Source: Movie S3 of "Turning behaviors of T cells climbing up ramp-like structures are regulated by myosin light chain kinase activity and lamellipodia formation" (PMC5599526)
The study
The authors make transparent polymer surfaces with ramp-like steps about 5 µm high, coat them with the adhesion molecule ICAM-1, and film mouse DO11.10 T cell blasts crawling from the lower plane up the ramps. They use inhibitors and fluorescence imaging to study how the cells migrate there.

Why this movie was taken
It shows myosin light chain in a T cell treated with CK636, an inhibitor of the Arp2/3 complex (which drives lamellipodia formation), for comparison with untreated and ML7-treated (myosin light chain kinase inhibitor) cells. The cells express MLC-GFP; pseudo-colour shows its relative fluorescence intensity (no colour key is given; blue appears to be low, red to white high). The yellow vertical line marks the interface between lower plane and ramp; which side is the ramp is not labelled. Single panel, one frame every 2 s, clock in mm:ss, 00:00 to 02:08. Scale bar (white) 10 µm.

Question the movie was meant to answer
Where is MLC-GFP in a CK636-treated T cell before, during and after it meets the interface, and how does this relate to the cell's shape and direction of movement?

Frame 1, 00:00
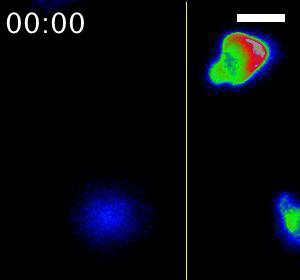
T cells crawling on ICAM-1 grip the surface through the integrin LFA-1. Normally, Arp2/3-branched actin pushes a thin lamellipodium out at the front, while myosin II, which carries the light chain tagged here, contracts the cortex and helps retract the rear. CK636 blocks Arp2/3, so any protrusion must rely more on other means, such as formin-built actin or myosin-driven pressure that pushes out blebs. The experiment asks where the contractile machinery sits when such a cell meets the step, and whether its position predicts where the cell goes.

The cell nearest the interface is already polarised. MLC-GFP is most concentrated in a broad cap on the side away from the interface, while a narrow, rounded lobe with less MLC-GFP points toward the line, still about 4–5 µm short of it. This fits a myosin-rich rear and a blunt front heading for the interface, but one frame cannot show direction. The lobe could be a bleb-like protrusion or, less likely, a trailing tail. The signal is total MLC-GFP, so it also reflects cell thickness and does not report phosphorylation. The diffuse cell across the interface is out of focus, probably at another height, so its weak signal says little about its myosin.

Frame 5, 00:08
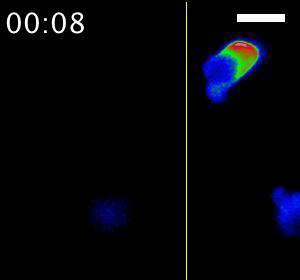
The T cell is crawling with its myosin-rich pole at the back. The rear cap of MLC-GFP advances about 2–3 µm in 8 s while the opposite end extends, so the low-MLC lobe is at the front, not a trailing tail. The original lobe is absorbed as the body fills in behind it. By 00:04 a new rounded bud appears and grows, aimed more along the interface than across it; the cell is still about 4 µm short of the line.

The cell also narrows as its rear draws in, though dimming of its edges exaggerates this; myosin contraction may be squeezing the contents forward. With Arp2/3 inhibited, pressure could be inflating the bud as a bleb, though formin-built actin is not excluded. The round low-signal zone behind the bud is probably the nucleus, which excludes MLC-GFP and is carried in the front half, as is usual in crawling T cells.

The other two cells and this cell's front dim together, but its rear cap stays at the top of the intensity scale. Bleaching or a uniform loss of light should have lowered the cap too, so a focus change, or a display rescaled to each frame's brightest pixels, fits better. The lasting rear bias can be interpreted; a loss of myosin from the front cannot.

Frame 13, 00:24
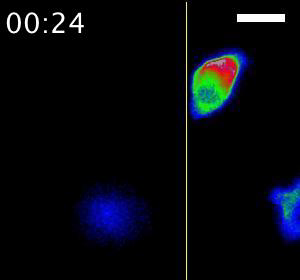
The T cell turns its side bud into its new leading end and moves its body into it, bringing its edge within about 1 µm of the interface without crossing. The constriction behind the bud is gone by about 00:16, and the low-signal zone, probably the nucleus, moves about 6 µm forward while the rear edge advances only 3–4 µm. The contents are therefore moving faster than the rear, as expected if the myosin-rich rear squeezes them forward, though front traction could also pull them.

MLC-GFP stays strongest at the rear, now spread along the flanks behind the nucleus. From about 00:22 a small, low-MLC point extends from the front toward the line, so protrusion still starts where MLC is low, despite CK636.

The front's stronger signal does not show myosin recruitment, because the neighbouring cells brighten too while the rear cap stays at the top of the scale. Such a recovery again fits a focus change or display rescaling, not bleaching.

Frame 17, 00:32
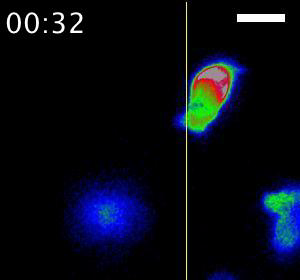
The T cell makes first contact across the interface with a small side protrusion, while its body keeps gliding along the line. The earlier front point fills with cytoplasm by 00:28. A new low-MLC protrusion then emerges from the flank near the front, faint at first, and reaches about 2–3 µm past the line by 00:32. Its small, narrow shape fits a bleb or formin-built process better than a broad lamellipodium, as expected with Arp2/3 inhibited, but MLC-GFP alone cannot distinguish these.

The front and probable nucleus advance about 3 µm and the rear about 2 µm, so the cell now moves nearly as a unit. A thin trailing point at the rear may be a retraction fibre still attached to ICAM-1.

MLC-GFP remains strongest in the rear cap, so contact has not visibly relocated it toward the interface. The cap's higher signal is not evidence of recruitment, because the neighbouring cells brighten too. The low-signal zone also fades, probably from the same change or from nuclear movement.

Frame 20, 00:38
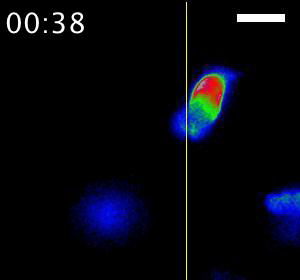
The T cell is enlarging its foothold across the interface while its myosin-rich rear pulls in behind. The side protrusion hardly reaches farther (about 3 µm past the line), but its base roughly doubles in width until it merges with the front. Its MLC-GFP signal rises by 00:36, showing that cytoplasm is flowing into it. A rounded, filling lobe fits pressure-driven inflation, though formin-built actin could also widen it despite CK636.

The rear edge and the probable nucleus each advance about 2 µm, the main front only about 1 µm, so the cell shortens slightly. Rear contraction may thus be supplying volume to the side lobe, but most of the body has not crossed.

MLC-GFP stays highest in the rear cap; the lower signal at 00:38 is shared by the other cells, so it is not myosin loss. The trailing point creeps forward by more than 1 µm, so the attachment I suggested earlier, if present, is slipping or peeling rather than anchoring the rear.

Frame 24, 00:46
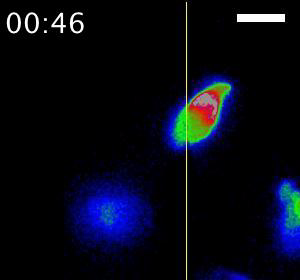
The T cell is turning its long axis toward the interface and bringing its body in behind the new foothold. The side lobe and original front have merged into one blunt leading end straddling the line. The cell's axis swings from about 30° to nearly 40° off the line, a modest turn that fits the side protrusion now steering the cell.

The rear does much of the moving: the MLC-GFP-rich cap and trailing tip each advance about 2–3 µm, while the front gains 1–2 µm, part of which may be apparent because the edge brightens. This fits myosin contraction retracting the rear, though front traction could also pull it forward.

The trailing point now looks like a tapering, uropod-like tail continuous with the body, rather than the retraction fibre I suggested. MLC-GFP peaks just ahead of this tail, still in the rear half. The abrupt brightening at 00:44 appears in the other cells too, so the stronger front signal does not show myosin recruitment to the interface.

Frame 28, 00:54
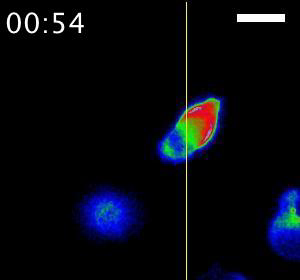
The T cell is pushing a second blunt lobe from its leading end and carrying the rest of the body across the interface behind it. A small, low-MLC bud appears at the front corner by 00:48, then fills and widens into a rounded lobe about 5 µm past the line. The front advances 3–4 µm and the rear about 4 µm, so protrusion and retraction are now roughly matched, as expected if rear contraction or front traction moves the body into the lobe. About a third of the cell has crossed.

MLC-GFP stays highest behind the interface, in an arc along the rear flanks. The tail seems to thicken and fill with MLC-GFP at 00:48, but this comes in a single frame, together with a sharper outline of the whole cell and brighter neighbours. It is therefore probably a focus change, not myosin moving into the uropod, and by 00:54 the tail is narrowing again.

By 00:54 a shallow waist straddles the line, and just ahead of it the low-signal zone has deepened. This is probably the nucleus entering the lobe; the zone was already visible at 00:48–00:52. The deepening itself is partly shared, because the other cells also dim from 00:50 to 00:54, and thinning or a changing height at the ramp could add to it.

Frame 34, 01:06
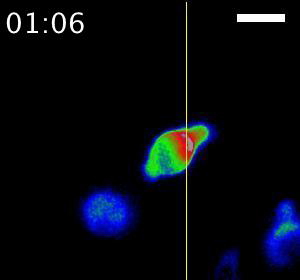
The T cell carries more than half of its body across the interface, squeezing its contents forward as the rear empties. Front and rear each advance about 5–6 µm in 12 s, so the step does not visibly stall it. The leading lobe widens around the low-signal zone, which stays discrete and ends up wholly past the line, strengthening its reading as the nucleus. The waist at the line disappears by about 01:00, and the rear then narrows into a neck and knob-like uropod, probably through myosin contraction, although traction could also pull contents out of it.

MLC-GFP remains highest behind the nucleus, and this band now straddles the interface. It has travelled there with the body, so its position does not indicate recruitment to the step.

From 01:02 the front corner extends a small low-MLC bud that fills by 01:06, another bleb-like or formin-built protrusion. A focus shift around 01:00, when the out-of-focus cell sharpens, may account for some of the front's brightening and apparent widening.

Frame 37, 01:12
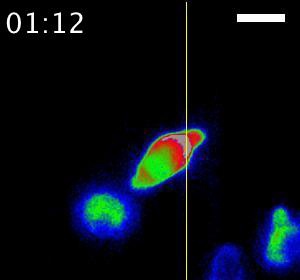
The T cell keeps using the front bud as its leading end, drawing itself into a spindle as the body flows into it. The bud widens by 01:08 with a waist behind it; by 01:10 the waist has mostly filled, and by 01:12 the front tapers to a wedge. This bud-then-fill cycle repeats the earlier ones, so bleb-like or formin-built protrusion can sustain movement beyond the step despite CK636. In other work, CK636-treated T cell blasts of this type are also elongated, with sharp pseudopodia and a narrower body [PMC3771970].

The front advances 3–4 µm and the rear only about 1 µm, so the cell stretches by 2–3 µm and forward extension outpaces retraction for the moment. The probable nucleus moves forward about 2 µm, while the tail still reaches about 4 µm behind the line.

MLC-GFP remains highest in a crescent behind the nucleus, at the neck of the uropod, where contraction could push the nucleus and cytoplasm forward. The crescent lies at the interface because that part of the cell is now crossing it. Its apparent spread along one flank, and the brighter front, are not evidence of recruitment, since the neighbouring cells brighten strongly too.

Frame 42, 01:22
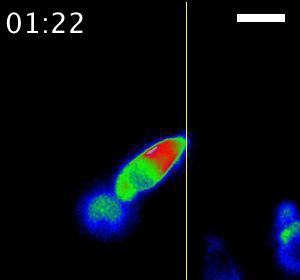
The T cell completes its crossing by retracting its uropod at a steady pace. The tail closes the last 4 µm to the interface at about 0.4 µm/s, so the step does not visibly snag it. The rear knob and neck smooth into a taper by 01:18 as the rear is drawn into the body, which fits myosin contraction with release of adhesions, though front traction could contribute. The probable nucleus also advances about 4 µm, so the cell moves nearly as a unit.

At the front, the wedge fills into a blunt end by 01:20. By 01:22 a rounded lobe with a notch behind it bulges toward the out-of-focus neighbour, another bleb-like or formin-built protrusion that may start a turn. The outlines meet in projection, but the focus difference leaves contact uncertain.

MLC-GFP still fills the rear half behind the nucleus and leaves the interface with it, so it follows cell polarity rather than the step. The fading of its brightest crescent from 01:18 is not myosin loss, because the neighbour dims too.

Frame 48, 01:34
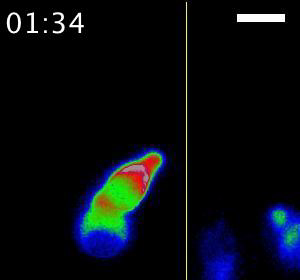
The T cell has left the interface and keeps crawling with the same rear-biased MLC-GFP, so this polarity does not depend on touching the step. Its rear moves about 6 µm in 12 s (about 0.5 µm/s), leaving the tail nearly 5 µm beyond the line. The tapered rear pinches into a rounded uropod between 01:26 and 01:34, while the strongest MLC-GFP forms an arc at its base, behind the nucleus. A myosin-rich cortex there could be squeezing contents forward, though thickness may add to the signal.

The front lobe fills and loses its notch by 01:26, completing another protrusion cycle without an obvious broad lamellipodium. Its outline then merges with the neighbour's. That cell, which had kept its place since 00:00, shifts about 3 µm along the interface as the T cell's front reaches it. Contact is therefore likely, and the T cell may push the neighbour or trigger its crawling, although overlap in projection and chance remain possible.

The neighbour's MLC-GFP lies on the side facing the T cell. It was already brighter there before the outlines met, so this is probably the neighbour's own myosin-rich rear, and the cell is moving away from that side. The stronger signal ahead of the T cell's nucleus was likewise visible before they met, so it is probably the T cell's own cytoplasm, not overlap.

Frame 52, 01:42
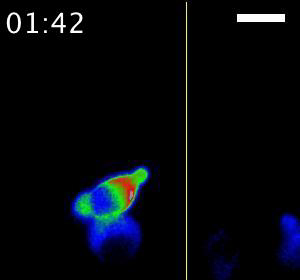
The T cell turns away from its neighbour by making a new leading lobe at its front corner. The corner is rounded until 01:38, juts out at 01:40, and by 01:42 is a lobe with a waist, about 3 µm farther forward in 4 s. This speed and shape fit a bleb, though formin-built actin remains possible; in other work, T cells with reduced Arp3 made blebs about 3 µm across at the leading edge [PMC7028084]. The patch of stronger signal ahead of the nucleus moves into the lobe, as expected for cytoplasm flowing into it. The cell's axis swings to 60–65° off the interface, while the neighbour drifts about 2 µm the other way, so the T cell is not pushing it now.

The tail and probable nucleus each advance 4–5 µm, and the uropod becomes a sharper knob. MLC-GFP stays rear-biased; its brightest part shifts to the flank opposite the lobe, where contraction could help drive the turn. All cells dim, so the weaker arc is not myosin loss and the nucleus's darkening is partly shared.

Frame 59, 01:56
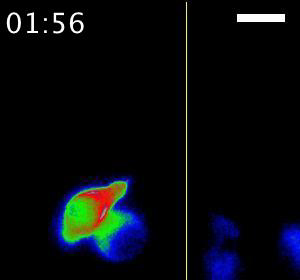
The T cell abandons its last turn: its contents move into the front lobe, then a new front forms on the side nearer the neighbour. By 01:46 the lobe's waist has gone as the probable nucleus moves in, and by 01:48 that nucleus lies close to the leading edge. Cytoplasm then collects beside it, bulging into a blunt corner by 01:56 and swinging the axis back to roughly 45° off the interface. Pressure-driven flow fits this, though formin-built actin could also extend the corner.

Nucleus and tail each advance about 5 µm, and the uropod knob broadens into a taper as it is drawn in. MLC-GFP stays highest behind the nucleus and along the neighbour-facing flank. The new corner forms on that same side, so my idea that this flank's contraction steers the cell now looks weaker.

The neighbour's MLC-rich side trails as it drifts about 2 µm away, supporting its own rear polarity. General brightening partly explains the stronger front and fading nucleus.

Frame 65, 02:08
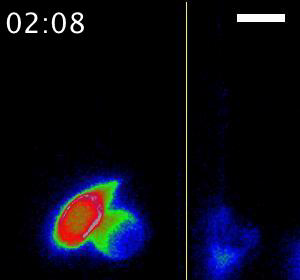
The T cell has slowed, so its burst of turning has not yet produced a new sustained run. The tail tip barely moves until 02:04, then retracts about 2 µm by 02:08, while the front creeps forward by roughly the same amount and the probable nucleus by 1–2 µm. The blunt corner fills and smooths into a broad oval front instead of growing into a new lobe. The cell does not round up: it keeps a tapered tail, a length of about 17 µm and an axis near 45° off the interface, so its polarised shape outlasts the slowing.

The uropod thins to a point by 02:00. Adhesion may be holding its tip until myosin contraction or front traction pulls it in.

MLC-GFP remains brightest along the flanks and behind the nucleus, but by 02:08 high signal nearly encircles it and the front is almost as bright as the rear. The rear bias may therefore be weakening. However, the haze around the cells widens at the same time, so defocus, display rescaling or greater front thickness could produce much of this, and it does not establish myosin recruitment. The tail dims despite the brighter body, as expected if cytoplasm drains from it. The adjoining neighbour stays nearly still, perhaps restricting movement on that side, though contact remains unproven.

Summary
The T cell crawls by keeping MLC-GFP, and presumably its contractile cortex, behind the nucleus while blunt, low-MLC buds form ahead and fill with cytoplasm. Rear contraction probably squeezes the contents forward, while LFA-1 on ICAM-1 should supply grip; neither force nor adhesion is visible here. With Arp2/3 inhibited, the buds could be blebs or formin-built.

The cell is rear-polarised at 00:00. Buds at 00:04 and about 00:22 bring it to the interface, and a side protrusion crosses by 00:32. This widens into the new front, turning the cell modestly across the line (00:38–00:46). By 01:06 the probable nucleus has crossed, and the uropod clears the line at about 01:22, roughly 50 s after first contact. The cell continues with rear-biased MLC-GFP, meets a neighbour at about 01:24, turns at 01:40–01:42 and again by 01:56, then slows by 02:08 while staying elongated. Its net displacement is about 45 µm in 128 s (0.35 µm/s), without a visible stall at the step.

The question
The movie answers this largely for one cell. MLC-GFP is highest at the rear before contact (00:00), at first contact (00:32), as the cell crosses (01:06) and afterwards (01:34). It lies at the interface around 01:06–01:12 only because the rear half is passing through, so I see no recruitment there. Low-MLC protrusions lead and set direction, while the MLC-rich rear narrows into a uropod and follows. At 02:08, high signal nearly encircles the nucleus as the cell slows, but defocus may contribute.

The companion movies, one cell each, fit this. The untreated cell also carries a rear MLC-GFP crescent behind its nucleus before, during and after crossing, but behind a broader front. The ML7-treated cell often adds a second MLC-GFP cap at its front. So CK636 leaves rear polarity in place here and changes mainly the shape of the cell and its front.

The far side is probably the ramp: the caption says the cell climbs, and the far-side neighbour comes into focus while near-side cells fade. Focus changes, cell thickness and single cells limit the answer. The display also seems rescaled to each frame's brightest pixels, so intensities cannot be compared between frames. Total MLC does not show myosin activity.

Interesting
1. Steering by successive buds. A side bud becomes the front at 00:32–00:46, and others repeat this at 01:02–01:12 and 01:40–01:56. Protrusion choice may steer the cell more than myosin position. I am fairly sure of the cycle, unsure of its mechanism. Other work supports both readings: T cells with reduced Arp3 bleb at the leading edge [PMC7028084], while CK636-treated T cell blasts are narrow with sharp pseudopodia [PMC3771970]. Small lobes also form in the untreated cell on a flat surface, so budding alone is not specific to CK636. Membrane and F-actin markers would test for blebs (membrane initially free of actin); the formin inhibitor SMIFH2, which also affects myosins [PMC8121067], needs formin knockdown alongside.

2. The probable nucleus nears the leading edge at 01:48, ahead of the MLC-rich rear. It might act as a piston or simply be carried by flow. The untreated cell also carries it close behind the front, so this does not need Arp2/3 inhibition. Confidence is moderate that it is the nucleus, low on function. A DNA dye, cytoplasmic flow tracking and local myosin inhibition would help.

3. Meeting a neighbour. The neighbour keeps its place for over 80 s and starts to move as the T cell's front reaches it (01:24–01:34); the T cell then turns away, and later slows with a weaker MLC bias (01:56–02:08). Contact may affect both cells, but focus, thickness, overlap or a spontaneous pause could explain it; confidence is low. Confocal imaging with a membrane dye and a volume marker, comparing touching with isolated cells, would test this.

